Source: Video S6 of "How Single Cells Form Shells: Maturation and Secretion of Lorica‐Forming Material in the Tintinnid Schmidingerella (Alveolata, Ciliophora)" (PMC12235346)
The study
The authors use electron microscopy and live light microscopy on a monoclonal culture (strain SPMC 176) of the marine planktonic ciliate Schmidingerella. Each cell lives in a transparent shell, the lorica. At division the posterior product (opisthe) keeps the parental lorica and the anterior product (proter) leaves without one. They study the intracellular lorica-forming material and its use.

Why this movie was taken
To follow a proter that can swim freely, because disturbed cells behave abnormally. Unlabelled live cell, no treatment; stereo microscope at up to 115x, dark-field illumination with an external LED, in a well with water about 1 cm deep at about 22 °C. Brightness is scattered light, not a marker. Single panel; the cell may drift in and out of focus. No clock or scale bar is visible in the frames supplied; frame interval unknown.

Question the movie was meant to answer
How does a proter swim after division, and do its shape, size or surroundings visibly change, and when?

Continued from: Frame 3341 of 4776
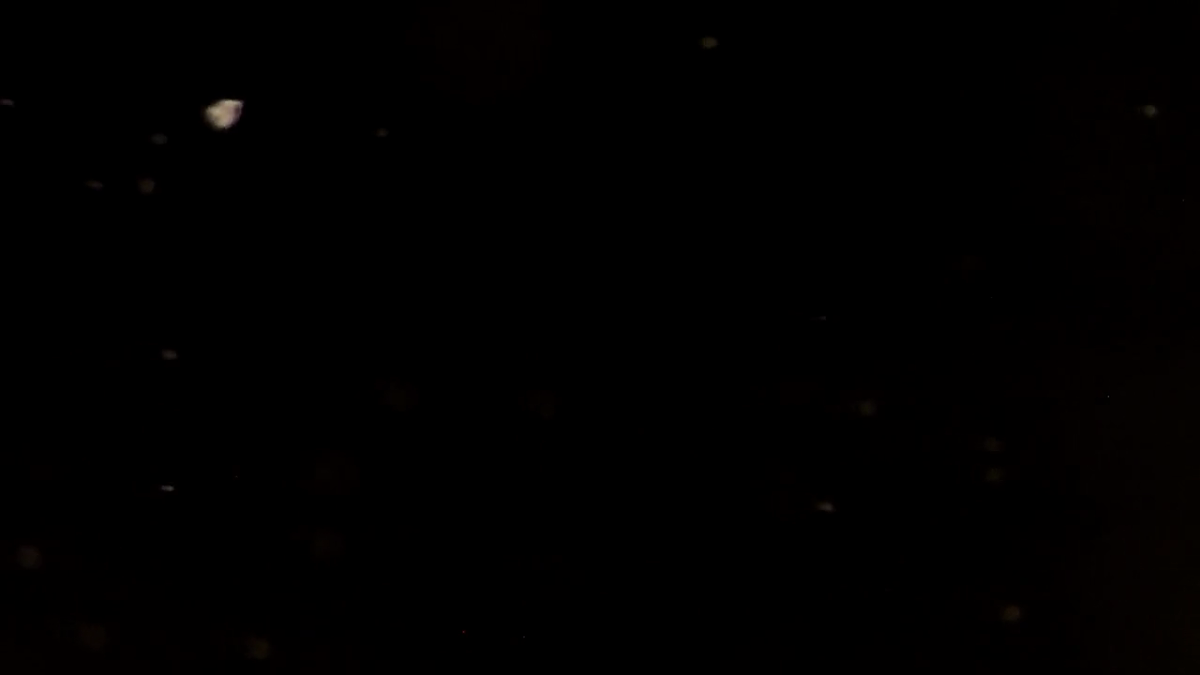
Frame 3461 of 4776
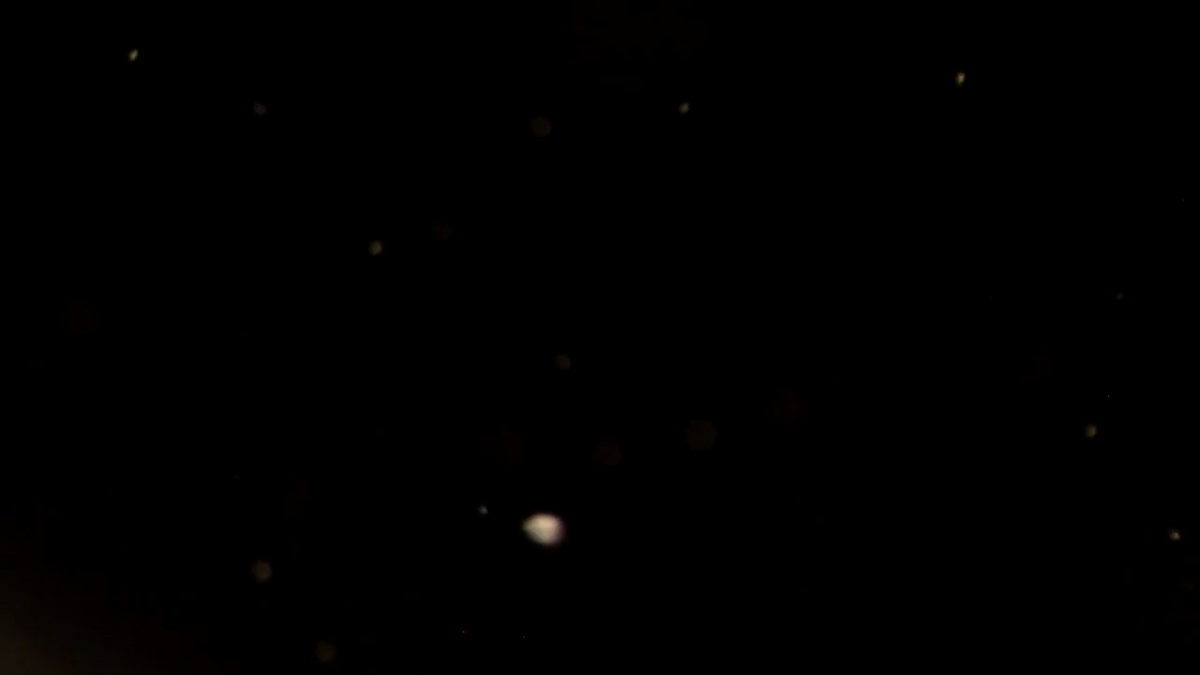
The proter completes another run, turn and run. Relative to the suspended specks it first covers about eleven body lengths at a nearly constant pace, about one and a half lengths every eight video frames. It then turns through roughly a right angle and advances only three to four lengths. The broad end leads on both sides of the turn and the point trails, so the membranelle crown probably pulls the cell throughout and steers by rotating it. A small speck lies ahead of the cell after the turn and behind it later, confirming continued swimming.

The slower progress need not mean a weaker beat: the cell becomes a soft disc and the specks change focus, so part of its path probably runs in depth.

During the fast run the side view is sharp: a dark gap separates the pale cell from a thin bright line that runs to the pointed rear, while the fringe spreads at the broad front. This is among the clearest signs so far of a new lorica around the cell. The gap fades when the cell tilts into a plumper teardrop, as expected of a view effect rather than remodelling.

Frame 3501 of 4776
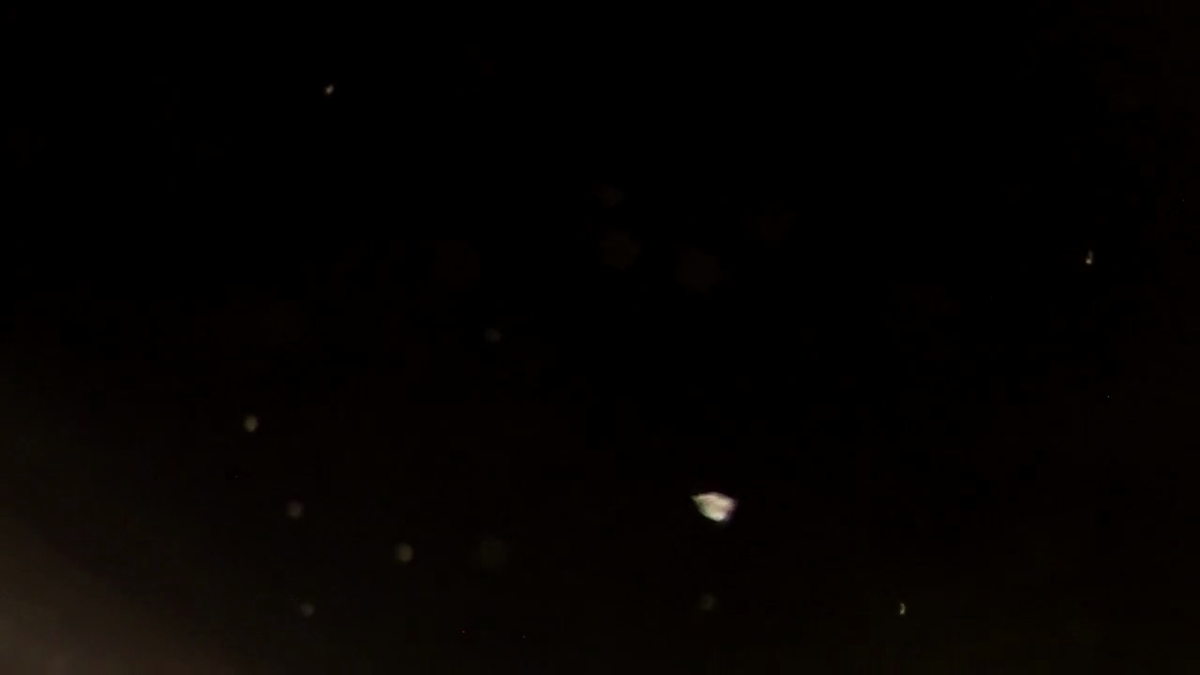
The proter dips briefly onto a new heading, then swings back and picks up speed, so it steers by rotating its whole body again. Relative to the suspended specks it first covers about one and a half body lengths, slowly, with its pointed end turned up and its broad rim facing the way it goes. Its axis then swings back step by step, and it advances roughly five more lengths, faster, broad end leading. Uneven beating around the anterior membranelle crown probably turns the cell, and more even beating restores the run.

With the cell in better focus, short projections flare from the corners of the broad rim, probably membranelles. At the turn a dark gap shows along the flank inside a thin bright line, then gives way to several lengthwise bright lines that run toward the rear point. Such a shift as the cell rolls fits a thin-walled new lorica around it, with wall edges and cell surface overlapping differently in each view; folds or angles in the wall could add lines. Overall size is unchanged, and no loose material is discernible.

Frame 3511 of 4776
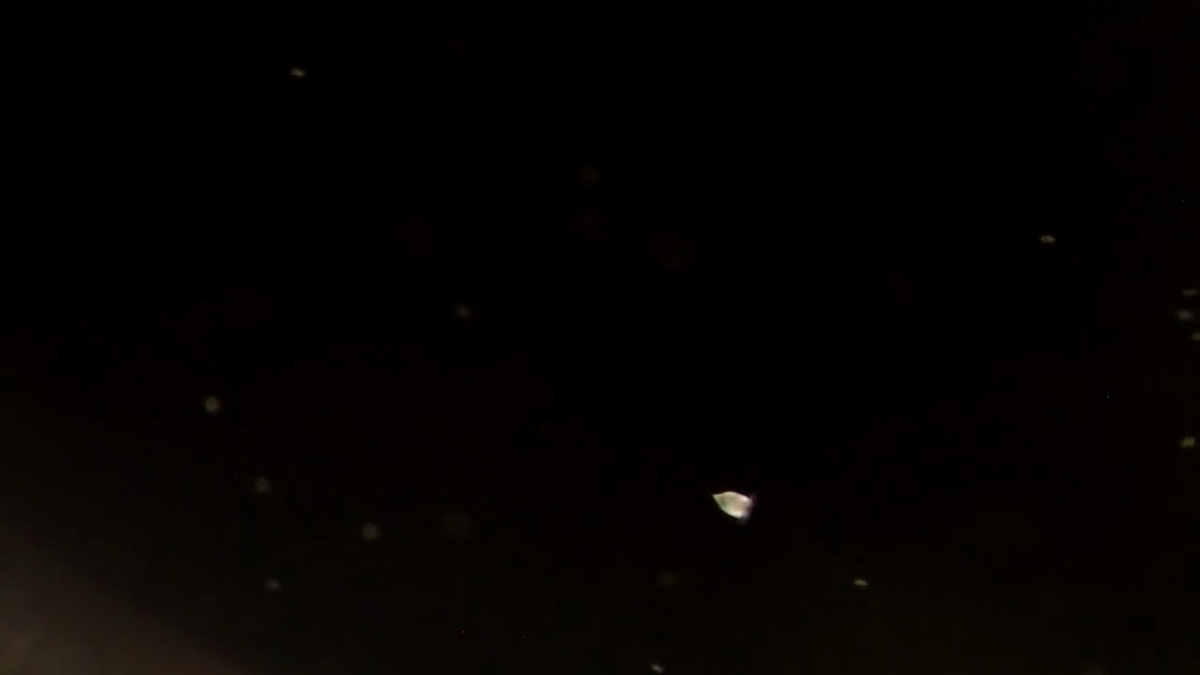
The proter holds its run, covering just under two body lengths relative to the suspended specks, with its broad end leading and its pointed end trailing. Its path lies close to its long axis, and that axis barely changes, so the membranelle crown is probably pulling fairly evenly, without the uneven beat proposed for the turns.

With the cell side-on and in fairly good focus, a faint, soft fringe extends past both corners of the broad rim, with a shallow dip between them. This fits membranelles spread around the peristome better than a solid edge, although single membranelles and their beat remain unresolved.

The lengthwise lines are now less distinct, while a bright margin along one side still runs to the rear point, as expected of one wall of a new lorica. Such a quick change favours slight rolling or focus over newly formed folds. The taper and size persist, and no loose material is discernible.

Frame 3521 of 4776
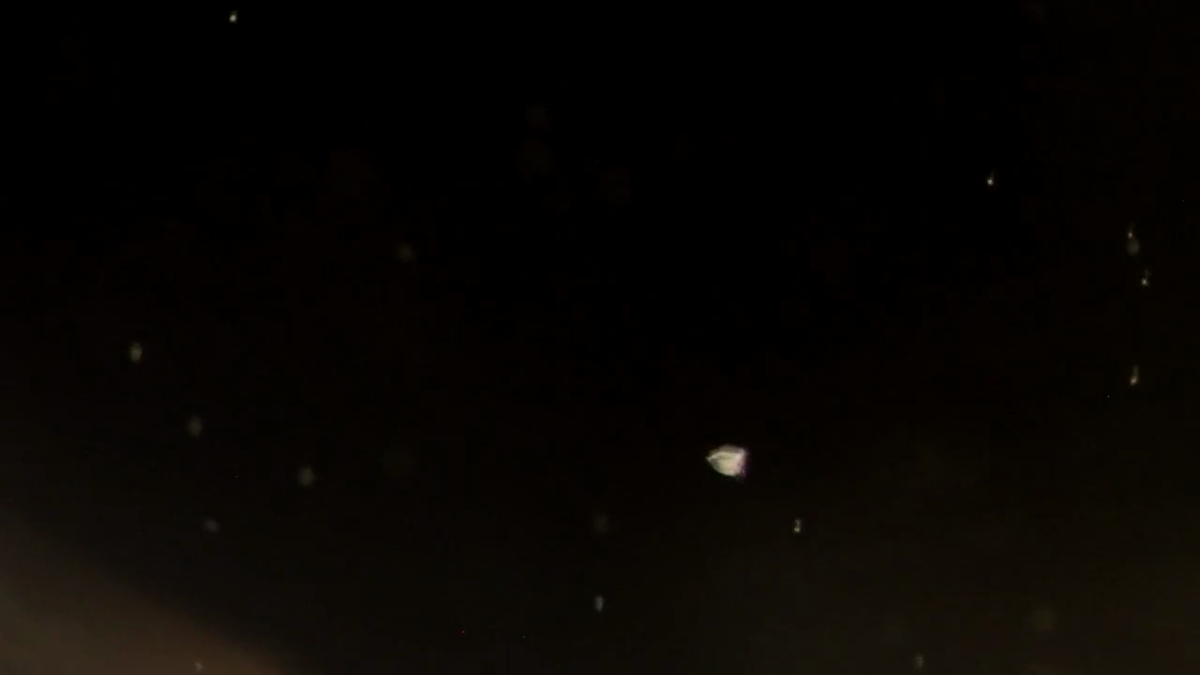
The proter keeps up its run at much the same pace, covering just under two body lengths relative to the suspended specks. Its broad end leads and its pointed end trails. The long axis swings only slightly, by 10 to 15 degrees, and the path stays close to it, so the membranelle crown probably makes a small steering correction rather than beginning another turn.

Lengthwise bright lines, faint a moment ago, become distinct again and converge on the pointed end, with a dimmer strip along one flank. Their return without a change in size supports rolling, perhaps about the long axis as many swimming ciliates do, although focus could contribute and no full rotation can be followed. Because the dimmer strip narrows to the same point as its bright outer edge, it probably is the space between the cell and its new lorica; a surface hollow cannot be ruled out.

The rim looks flatter, with a ragged fringe clearest at one corner, probably membranelles.

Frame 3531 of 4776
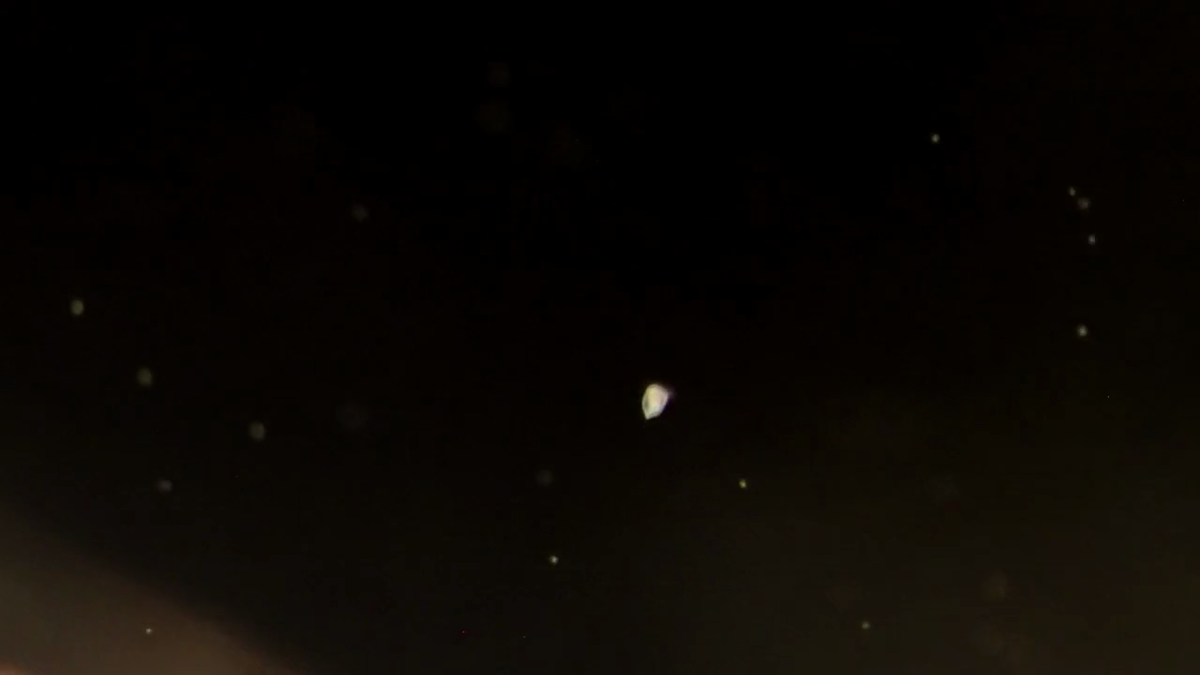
The proter breaks off its run and pivots sharply, swinging its broad end through roughly 70 degrees while making almost no headway. Relative to the suspended specks, its pointed end stays nearly in place as the rim sweeps around, so the body's shift back from the old heading mostly reflects this pivot. Slight backing from a brief reversal of ciliary beat cannot be excluded. Uneven pull around the anterior membranelle crown, which acts far from the rear tip, would probably produce such a turn.

The long dark gap inside a thin bright line returns along one flank, the body looks narrower, and the fringe shows mainly at one corner. The cell and its probable lorica turn together, so the pivot is a turn of the whole housed cell; roll and tilt explain the narrower view without contraction. No thread or stalk can be made out beyond the rear point.

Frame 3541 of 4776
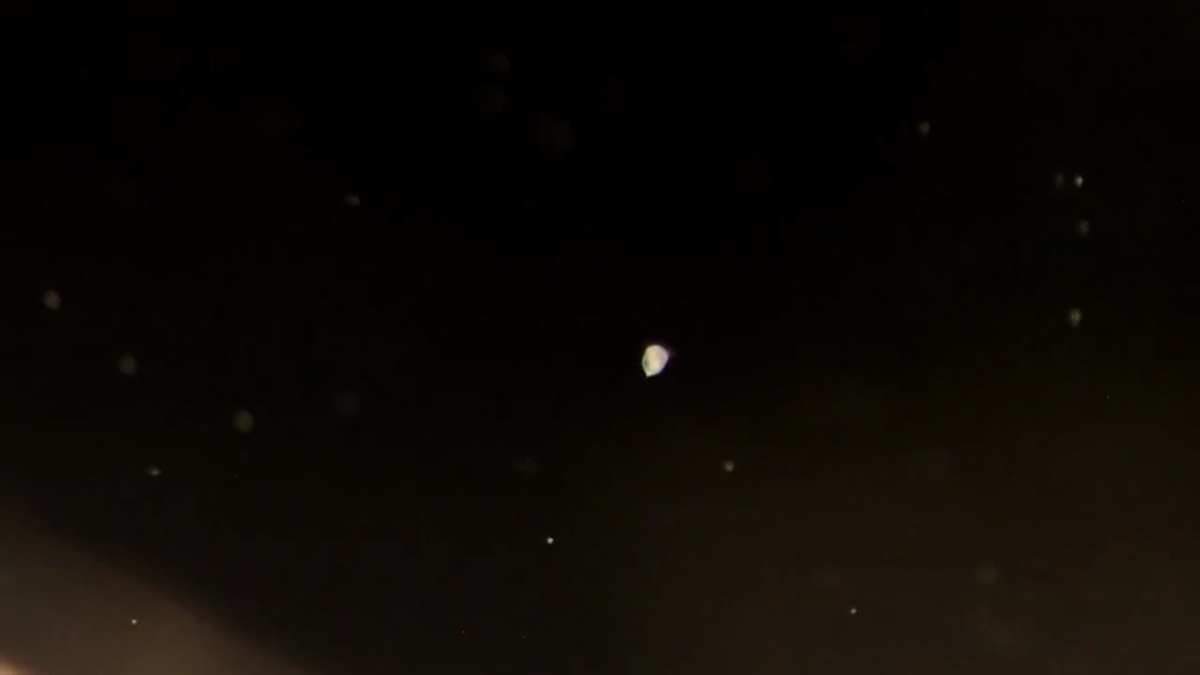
The proter follows its pivot with a short new advance on the new heading, so the turn does steer a fresh run. Relative to the suspended specks, it covers roughly two-thirds to nearly one body length, close to its long axis, with the broad end leading and the pointed end behind. The membranelle crown has probably returned to a more even pull. The specks change focus over this stretch, so the distance is approximate.

The body looks slightly shorter but about as wide, and the dark gap along the flank is smaller and less distinct. This fits a slight tilt and roll, which would hide a space between cell and lorica, better than contraction or emptying of a vacuole. The fringe still shows at one corner of the rim, and no loose material is discernible.

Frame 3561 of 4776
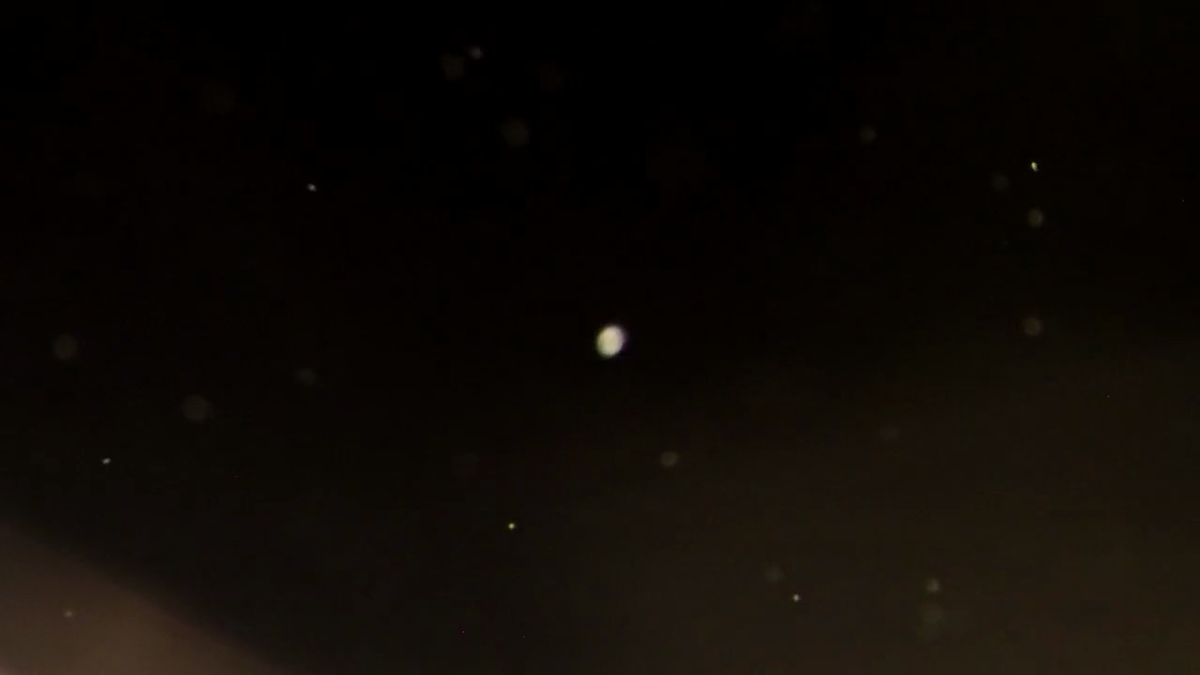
The proter advances and then doubles back, ending almost where it started. Relative to the suspended specks, it first covers a little over one body length on its new heading, then returns about as far in nearly the opposite direction. The return is the quicker part.

The cell rounds into a soft disc before the return and then becomes a sharper oval, while the specks keep much the same focus. It has therefore probably moved or tilted through depth, perhaps turning end over end so that its membranelle crown pulls it back. Because the pointed end is lost from view, a brief reversal of beat, with the cell backing up, fits equally well; the oral membranelles of this group are thought able to switch between forward and backward propulsion (PMC7384128). The earlier evidence for rotation may not apply to this turn.

The oval is close to the earlier cell in size, so contraction is not shown. The dark gap and fringe fade with tilt and defocus, and this view cannot report on the lorica.

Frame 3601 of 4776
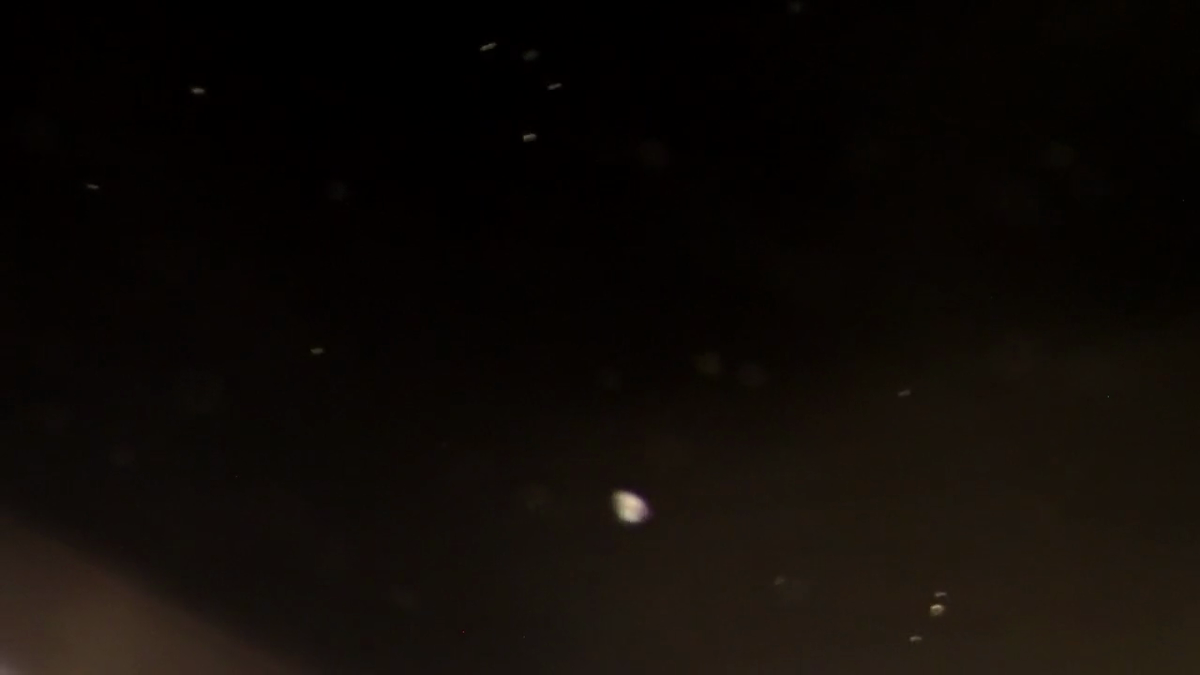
The proter now makes a sustained run instead of doubling back again, covering roughly four to five body lengths relative to the suspended specks and quickening slightly. Early on the taper reappears at the rear and the broad end faces forward, so the cell is swimming membranelle end first. This favours a whole-body rotation over backing up in the preceding turn, although that turn itself remains unresolved.

The path curves gradually to one side, by about 45 degrees in all and most of it late, while the outline changes from angular to oval, slanted, rounded and slanted again. The body probably rolls and wobbles about its path, as many swimming ciliates do, but a full cycle cannot be followed. Motion blur adds to the slanted elongation midway. A new set of specks comes into focus as the old set fades, so the cell may also be changing depth.

The bright edge lines show at the rear early in the run, as expected of the new lorica, and are lost as focus softens. No lasting change in size is shown.

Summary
A proter of Schmidingerella leaves division without the parental lorica and must build its own from stored cytoplasmic material. Throughout frames 2641–3601, the cell swims with its broad, membranelle-bearing end leading wherever its axis is clear and its pointed end trailing. It alternates runs with turns: a curve of about 65 degrees by 2671, a near-halt and new run by 2701, and a longer run by 2741. It then swims obliquely in depth (2751–2833). The film is cut at about 2841 and 2990, so these shots cannot be joined into one path or clock. The second shot shows a nine-length run and a turn into depth. In the third, the cell reverses course by 3101, turns sharply before 3221 and again before 3341, and makes runs of roughly eight to eleven body lengths by 3401. It pivots about 70 degrees by 3531, doubles back by 3561 and runs on by 3601. In clear side views its rear is a bright-edged point with a dark gap beside the cell, very probably a new, short lorica. Outline changes between teardrop, disc and oval are mostly tilt, rolling, focus and blur.

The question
Largely answered. The proter swims in repeated runs and turns through three dimensions. Its fastest runs (3177–3217, 3305–3401, 3489–3521) level off near one and a half body lengths every eight video frames. Projected speed drops to about half when the outline is round, which fits swimming in depth. Fringed side views support propulsion by the membranelles, but their beat is unresolved. Its surroundings do change, but apparently before 2641. In side views up to about frame 1000, the cell is a solid cone with no enclosed gap; by about 1585–1713 the rear is sharply pointed and bright-edged, and by 1937 a pale body lies inside a pointed outline. That outline recurs through 2713–3529 and later. The same dark-field set-up shows housed cells with this look, more strongly. The new lorica therefore probably appears between about frames 1000 and 1600; its release is not seen. From then on the outline does not lengthen measurably, so a finished flute-shaped shell is not shown. Magnification changes early, the film is edited, and the frame interval is unknown, so no real duration or growth in size can be given.

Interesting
First, the new lorica seems to be closely fitted and short, and the cell keeps swimming and turning in it. A finished wall has at least 4.5 times the volume of the stored material (PMC11853588), so swelling and reshaping may still lie ahead. I am fairly confident of the shell; a folded cell surface is the main alternative. Filming one cell at high magnification from release to completion would test this.

Second, the fine posterior point (2897–2929, 3161–3177) is probably the tip of the lorica rather than a naked stalk. Confidence is moderate, because no peduncle is resolved. Interference-contrast imaging of the same cell would show whether the peduncle is attached there.

Third, the proter turns by whole-body rotation, once pivoting around its nearly stationary posterior end (3521–3531). Uneven membranelle beating could produce this. I am fairly confident of the pivot, but not its cause; the return by 3561 could include backing. High-speed imaging of the membranelles and surrounding flow would distinguish these.

